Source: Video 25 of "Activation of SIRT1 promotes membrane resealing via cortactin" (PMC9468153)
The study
The authors injure the plasma membrane of cultured cells and isolated mouse muscle fibres with a laser, and test what the deacetylase SIRT1, its activator resveratrol and the actin-binding protein cortactin do in resealing.

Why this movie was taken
It is one of a pair comparing vehicle (DMSO) with resveratrol. By its order in the pair this should be the DMSO control, but the file itself does not say so. COS7 cells express cortactin tagged with mCherry, shown in green; brightness reports where cortactin is. Single panel, confocal, 100x objective. According to the methods, a 1 µm x 1 µm area is hit with a 405 nm laser 15 times (20 s in total), with images every 5 s for 20 s before injury and for 4 min after it, plus one or more images around the injury. No clock, scale bar or injury mark is visible in the two frames checked, so the injury site is not known from them.

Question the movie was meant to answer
Does the distribution of cortactin change at the injured site after laser injury, and if so, when and how?

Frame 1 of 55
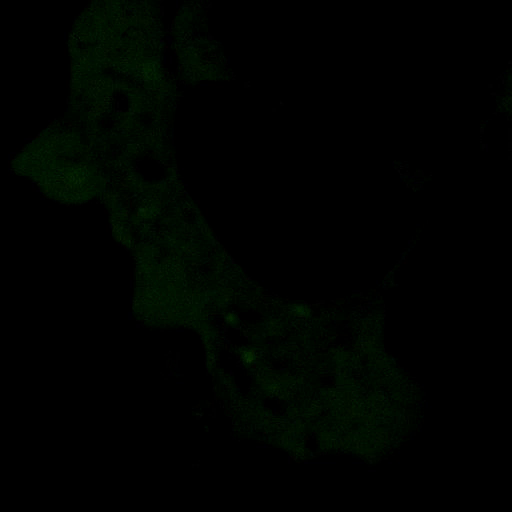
These COS7 cells are about to be tested on how they handle a hole in the plasma membrane. Cortactin binds actin filaments and, in other work, helps activate the Arp2/3 complex and stabilises the branched networks it builds, at lamellipodia, in the cell cortex and around endocytic and other vesicles. When a membrane tears, calcium rushes in, vesicles fuse or patch the gap, and cortical actin is first cleared and then rebuilt. Cortactin could help with that rebuilding, and SIRT1 can deacetylate it; mutations that mimic the deacetylated state strengthen actin binding (PMC13278358). The laser wound therefore asks whether cortactin moves to the damage, and how fast.

By the protocol this frame precedes injury, and the cells look intact. Cortactin-mCherry is mostly dim and spread through the cytoplasm of a long, curved cell (or closely joined cells), consistent with a largely soluble pool. It is somewhat stronger in the blunt side lobes, which could reflect local actin or simply thicker cytoplasm. Dark rounded gaps are probably organelles or vacuoles that exclude the protein. Compact bright spots in the broad end, and broader bright patches in the middle segment, the pointed lobe and the opposite end, may be actin-rich vesicles or patches, or aggregates of expressed protein. They exist already, so they cannot be counted as a wound response. No continuous cortical band is evident: the concave margin is about as bright as the cytoplasm behind it.

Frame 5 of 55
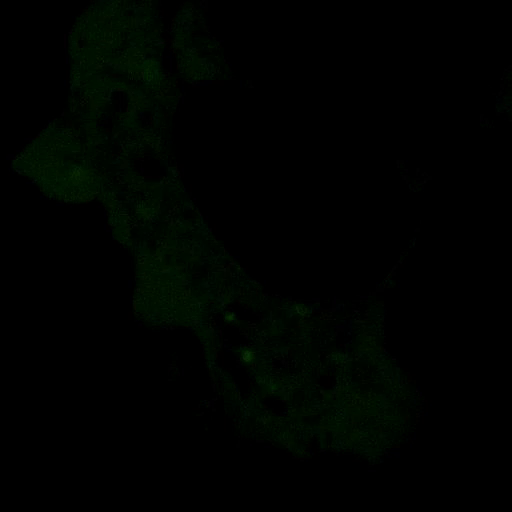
Cortactin is at a steady baseline, and nothing here looks like a wound response. If the frames follow the protocol's 5 s spacing, these five span the roughly 20 s before injury, so frame 5 would be about the last image before the laser.

The cell edges hold their outline, with no lobe advancing or retracting, so there is little sign of active protrusion on this timescale. The diffuse cortactin stays spread through the cytoplasm, and the bright spots in the broad end persist almost in place. Freely diffusing small vesicles would probably have wandered further, so these spots are more likely anchored actin patches, slow organelles or aggregates. The slightly sharper focus in the side lobe and the small changes around the dark gaps are no larger than the frame-to-frame flicker. Later accumulation of cortactin at a wound would have to exceed this flicker and appear where no spot exists now.

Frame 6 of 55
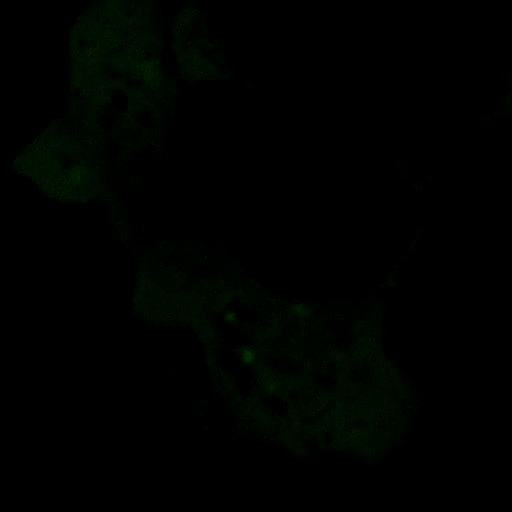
The laser has most likely struck the concave edge of the middle segment, between the two side lobes, since cortactin-mCherry there has dropped to the black level in one frame. This far exceeds the earlier flicker and fits frame 5 being the last image before injury. The signal is so dim that some residual fluorescence may be hidden below the display cutoff.

The loss is graded: nearly complete by the concave edge, about half in the blunt lobe, about a sixth in the pointed lobe and only a few per cent at the two ends. The separate neighbouring cell and the bright spots in the broad end are unchanged, which argues against a whole-field focus shift. The simplest explanation is bleaching: during some 20 s of 405 nm pulses, soluble cortactin probably diffused through the beam, darkening an area much wider than the target. Leakage through the wound, local loss of cortical actin or retraction of the edge could add to it, and the frames cannot separate these. The vanished edge therefore does not prove that cytoplasm is gone.

The cortactin-rich patch inside the middle segment has vanished too, either bleached in place or dispersed.

No cortactin accumulation is visible yet. Gradual, even refilling would suggest diffusion, whereas a focus brighter than its surroundings would suggest recruitment.

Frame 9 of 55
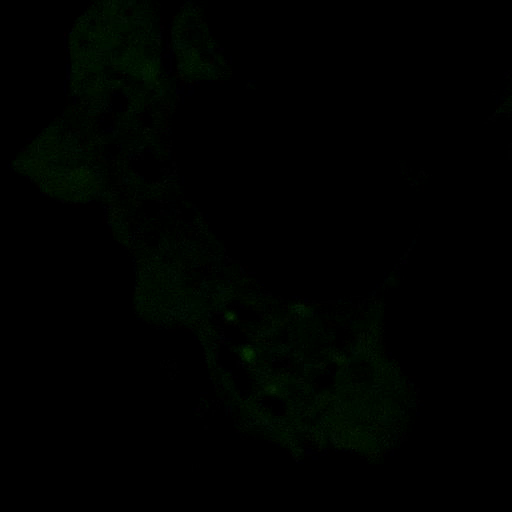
Cortactin is flowing back into the darkened middle segment, most likely as unbleached soluble protein diffuses in from the neighbouring cytoplasm. Over these three intervals, about 15 s if spacing is 5 s, the refilling is gradual and diffuse, reaching about a quarter of the pre-injury signal next to the concave edge and about half on the opposite side of the segment. By frame 9 the concave edge can be faintly traced again, with dark, probably organelle-filled gaps behind it. The pointed lobe has dimmed by roughly a further sixth meanwhile, as expected if it exchanges bright molecules for bleached ones. The separate neighbouring cell does not dim, so imaging bleaching contributes little.

The return of the edge makes lasting retraction or loss of cytoplasm unlikely, and strengthens the bleaching explanation. Refilling also argues against heavy, continuing leakage of cortactin, but it does not show that the membrane has resealed.

The cortactin-rich patch inside the middle segment does not refill; its place is now dark. A bleached structure that does not exchange its cortactin would look like this, as would a vacuole.

No focus at this edge outshines its surroundings, so recruitment to the wound is not yet evident. The spots in the broad end remain in place, consistent with structures unrelated to injury.

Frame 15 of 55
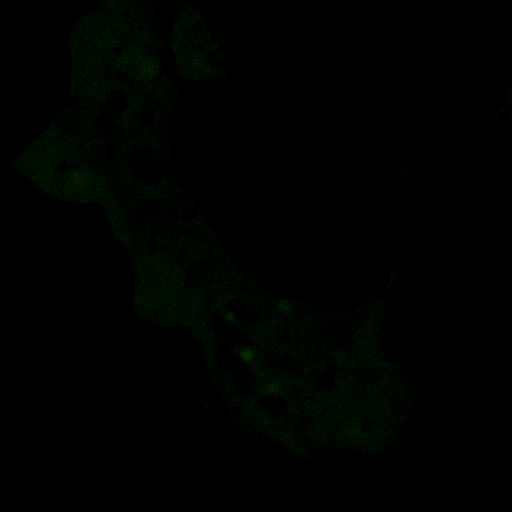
Soluble cortactin continues to even out along the cell, now more slowly. By frame 15, about 30 s after frame 9 if spacing is 5 s, the cytoplasm near the concave edge is back to a little over a third of its pre-injury signal, while the blunt lobe is at about 70 per cent. The ends of the cell have dimmed by about a fifth or more since frame 6, but the separate neighbouring cell has not, so the long cell shares one cytoplasm and is diluting its bleached molecules throughout. The concave margin refills somewhat ahead of the cytoplasm just behind it, about a half against a third. That cytoplasm is full of dark gaps and the difference is small, so diffusion still fits better than recruitment.

One cortactin-rich spot does move. The spot by the concave edge of the broad end stays put until about frame 11, then slides steadily along the margin toward the darkened segment, looking more compact, while the other three hold still. It is therefore not an anchored patch, as I suggested for all the spots; a vesicle or actin-coated organelle carried along cytoskeleton is more likely. Its direction invites a link to repair, but one spot, still short of the presumed wound, cannot establish that.

The dark gap in the pointed lobe, already there before injury, changes shape from frame to frame, as a mobile vacuole or organelle would.

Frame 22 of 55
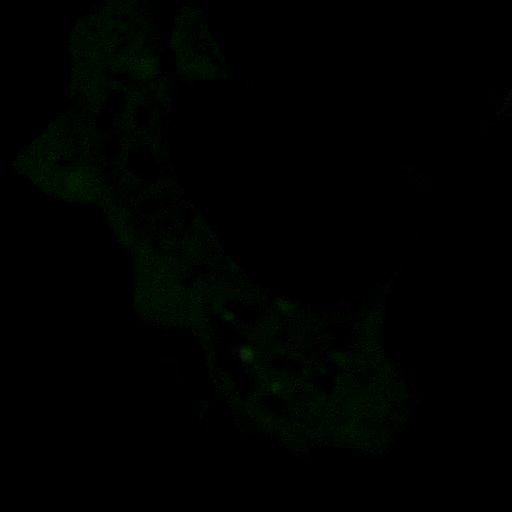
Cortactin is still unevenly restored, and the presumed wound shows no clear build-up. In frame 22, about 80 s after the darkening at 5 s spacing, the cytoplasm near the concave edge holds about 40 per cent of its pre-injury signal, against about 75 per cent in the blunt lobe and broad end. Refilling from here is slow. The persistent deficit may reflect slow passage through organelle-filled cytoplasm, bound cortactin that was bleached and does not exchange, or signal lost below the display cutoff. The concave margin stays ahead, at about two thirds of its earlier level, so it is now slightly brighter than the cytoplasm directly behind it, though dimmer than before injury. That could be easier diffusion along the edge or the start of recruitment, and this frame cannot tell them apart.

The cortactin spot on the margin of the broad end reaches its farthest point at about frame 18, then drifts back and becomes dimmer and elongated. That weakens the link to repair I raised: it looks more like a vesicle or actin-coated organelle shuttling and changing shape than one delivered to the wound. The other spots barely move, although the one beside a dark gap looks more compact. A faint patch deeper in the broad end persists, far from the presumed injury.

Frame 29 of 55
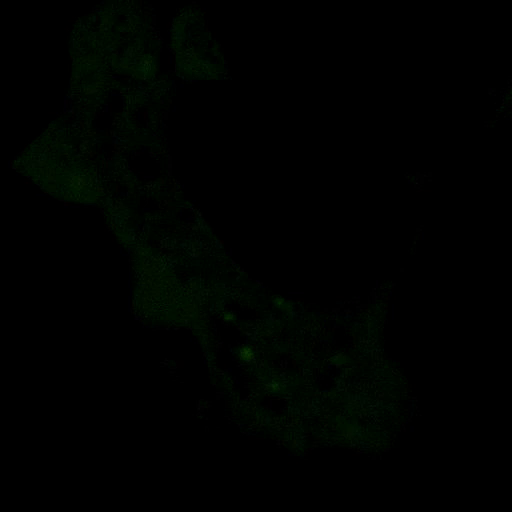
Cortactin keeps returning to the concave margin of the middle segment while the cytoplasm behind it has almost stopped refilling. At frame 29, about 115 s after the darkening at 5 s spacing, the margin is at about three quarters of its pre-injury signal and the cytoplasm behind it at about 45 per cent. A thin margin is therefore beginning to stand out, where before injury the two were equally bright. Simple mixing of the soluble pool does not readily explain a gap that widens as refilling slows, so slow return of cortactin to cortical actin becomes possible; a thickening margin or slight focus change could also do it. There is no compact focus, and a visible outline does not show that the membrane has resealed.

The marginal cortactin spot makes another short run toward the middle segment, slightly beyond its earlier farthest point by frame 26, then reverses. Local shuttling fits better than delivery. The lowest spot almost fades around frame 24 and then returns in the same place, more like an organelle dipping out of focus than cortactin dispersing and reassembling. The brightest spot stays put.

The dark gap in the pointed lobe is fainter by frame 29, consistent with a mobile vacuole or organelle crossing the focal plane.

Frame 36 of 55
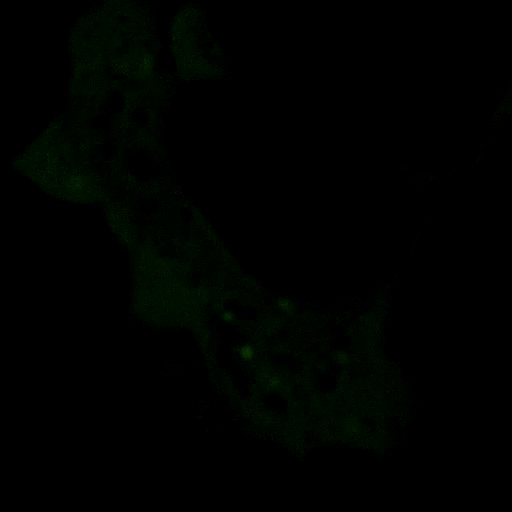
Cortactin now forms a thin brighter margin along the concave edge of the middle segment. Between frames 29 and 36 the margin climbs from about three quarters to about its full pre-injury signal, roughly 150 s after the darkening at 5 s spacing. The cytoplasm just behind it stays at about half and most of the cell below its starting level. Diffusive refilling alone should bring the margin no higher than its surroundings, so slow enrichment at the cortex is plausible, as expected if cortactin joins branched actin being rebuilt there. It is weak, spread along the edge rather than focal, and dimmer than the lobes. Thickening of the margin or a small focus change could mimic it, and without an F-actin or membrane marker these cannot be separated.

The marginal cortactin spot lengthens along the edge by frame 30, then becomes rounder by frame 36, ending slightly farther from the middle segment. A tethered vesicle or actin-coated organelle that deforms or turns would do this, so delivery to the wound loses further support. The lowest spot again weakens and partly returns near the same place, consistent with movement through focus, while the brightest spot stays put. Whether the membrane has resealed cannot be read from cortactin alone.

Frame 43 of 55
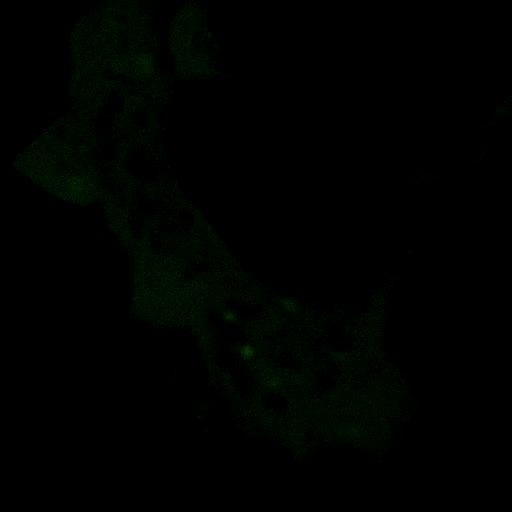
The concave margin of the middle segment keeps its thin band of cortactin, about 185 s after the darkening if spacing is 5 s. From frame 36 to 43 the band holds at about its pre-injury level, briefly higher at frame 42, and is roughly twice as bright as the gap-rich cytoplasm directly behind it. It has lasted through the whole interval, so it is more than flicker. It remains diffuse along the edge, without a compact focus, and is still dimmer than the lobes. Slow association with cortical actin is one explanation; a thicker or better focused margin is another.

The cortactin-bearing structures in the broad end behave independently of each other, which suits separate organelles better than a coordinated injury response. The marginal spot becomes more diffuse and drifts slightly farther from the middle segment. The lowest spot sharpens around frames 38 to 39, then fades again by frames 42 to 43, as in its earlier cycles through focus. A faint spot farther from the presumed wound blurs into the cytoplasm; it may have left the focal plane or lost cortactin. The brightest spot holds its place. Dark gaps in the middle segment change shape, probably as organelles move, so the cytoplasm there remains mobile.

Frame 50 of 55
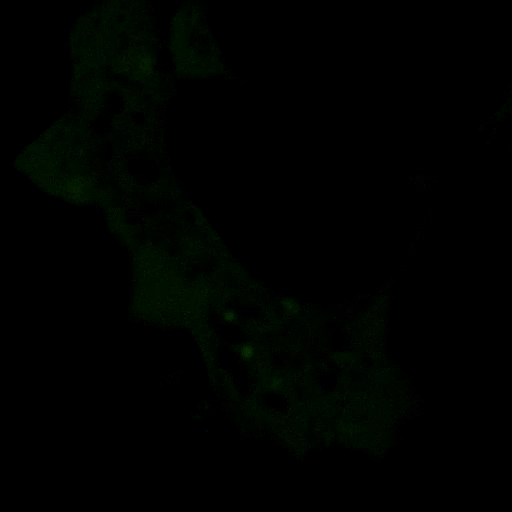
The band of cortactin along the concave margin persists, about 220 s after the darkening if spacing is 5 s. It dips slightly around frame 45, recovers by frame 47 and ends near or just above its pre-injury level, while the cytoplasm directly behind it stays near half. The margin has therefore recovered fully where its surroundings have not, which favours some binding or local thickening there over diffusion alone. The band is still dimmer than the lobes and has not gathered into a focus.

The cortactin-bearing structures keep behaving as local organelles or aggregates. The lowest spot sharpens around frames 48 to 49 and blurs again by frame 50, another probable passage through focus. The marginal spot becomes irregular but hardly moves, while the brightest spot stays put. The dark gap in the pointed lobe is again distinct at frame 49, suggesting the same mobile organelle.

The prong on the far side of the broad end is fuller than earlier in the movie, although most of that gain came before this interval. This could be slight spreading or a focus change, and its distance from the presumed wound gives no reason to call it repair.

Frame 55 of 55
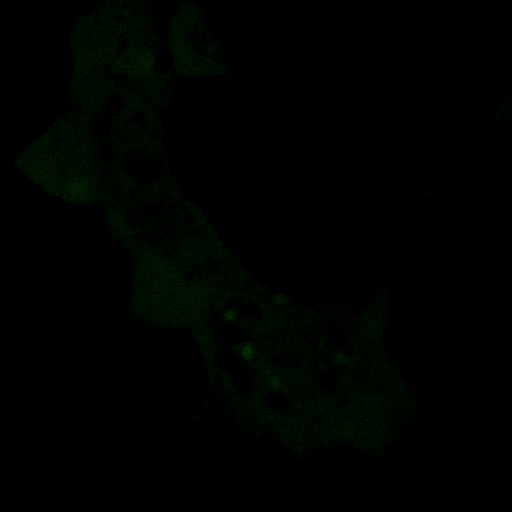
Cortactin ends the recording with a thin, lasting band along the presumed wounded margin but no compact focus. At 5 s spacing, frame 55 falls about 245 s after the darkening, matching the protocol's 4 min of follow-up. The concave margin is back to its pre-injury signal or slightly above, the cytoplasm directly behind it is near half, and the outer margin on the other side of the segment is at about three quarters. The early loss and refilling fit bleaching and diffusion; the late band suggests modest cortactin enrichment at the cortex. The enrichment is not confined to a wound-sized point: neighbouring stretches of the concave margin also recover fully, so thickening or a focus change along this edge remains possible.

The marginal cortactin spot moves again: it creeps toward the middle segment, then slides faster over frames 53 to 55 and becomes more compact. It still lies short of the presumed wound, and its earlier reversals favour a shuttling vesicle or actin-coated organelle over delivery to the damage. A spot deeper in the broad end sharpens by frames 54 to 55, possibly by entering focus.

Whether the membrane resealed cannot be judged. Any resveratrol effect needs the paired movie.

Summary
COS7 cells patch a torn membrane through calcium-triggered membrane fusion and cortical actin rebuilding, in which cortactin could take part by stabilising branched actin. Here cortactin-mCherry is mostly diffuse, with bright spots in the broad end and a patch in the middle segment. The baseline is steady through frame 5. At frame 6 the signal drops to the black level at the concave edge of the middle segment, the presumed wound. Taking frame 6 as time zero and assuming 5 s spacing, the cytoplasm there regains about a quarter of its signal by 15 s (frame 9), 40 per cent by 80 s (frame 22), and then levels off near half. The ends of the cell dim meanwhile but a separate neighbouring cell does not, so bleaching by the 405 nm laser followed by exchange through one shared cytoplasm explains this most simply; leakage or brief cortical loss may contribute. The concave margin recovers further, reaching its full pre-injury signal by about 150 s (frame 36) and holding it to 245 s (frame 55). The bright spots in the broad end behave independently: most hold their place, while one shuttles along the margin. Cortactin alone does not show whether the membrane resealed.

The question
The movie answers partly. Cortactin distribution changes at the presumed injured site in two phases: loss between frames 5 and 6 with diffuse, incomplete refilling, then a slow build-up of a thin brighter margin, emerging by about frame 29 and lasting from frame 36. This margin is about twice as bright as the gap-rich cytoplasm behind it, where before injury they matched, but it never exceeds the lobes and forms no compact focus. I read it as possible weak recruitment; thickening of the edge or a focus change could mimic it, especially as neighbouring stretches of the concave margin recover too. The marginal spot does not reach the presumed wound. The injury site is inferred from the darkening, and the signal is dim. In the paired movie (Supplementary Video 26), a similar darkening at frame 6 is followed by a distinct cortactin-rich focus on the cell edge, visible from about frame 30 and growing to the end. If the present movie is DMSO and the other resveratrol, this fits stronger recruitment with the drug, but one cell each cannot establish it.

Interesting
1. One cortactin spot moves along the margin, reverses and moves again (frames 11–18, 22–26 and 50–55 toward the wound, with drift back between). It could be an actin-coated vesicle or endosome. The movement is clear; its identity and any link to injury are uncertain. Co-image endosome, lysosome and F-actin markers, add unwounded controls, and inhibit Arp2/3 or depolymerise microtubules.

2. A cortactin-rich patch in the middle segment (frames 1–5) disappears at frame 6 and its place stays dark to the end, while spots in the broad end persist. The patch may have been bleached without exchanging its cortactin, or have been lost and replaced by a vacuole. The loss is certain, its meaning is not. Bleach single spots without wounding, stain endogenous cortactin, and express mCherry alone.

3. The concave margin above the presumed wound moves slightly inward, much of it by about frames 16–22, while the margin at the presumed wound bulges slightly outward late (frames 36–55), as the bright band forms. This could be local contraction beside weak protrusion, but dim edges and image drift account for part of it, so confidence is low. Track a membrane marker in z-stacks, with and without wounding and with myosin II or Arp2/3 inhibition.

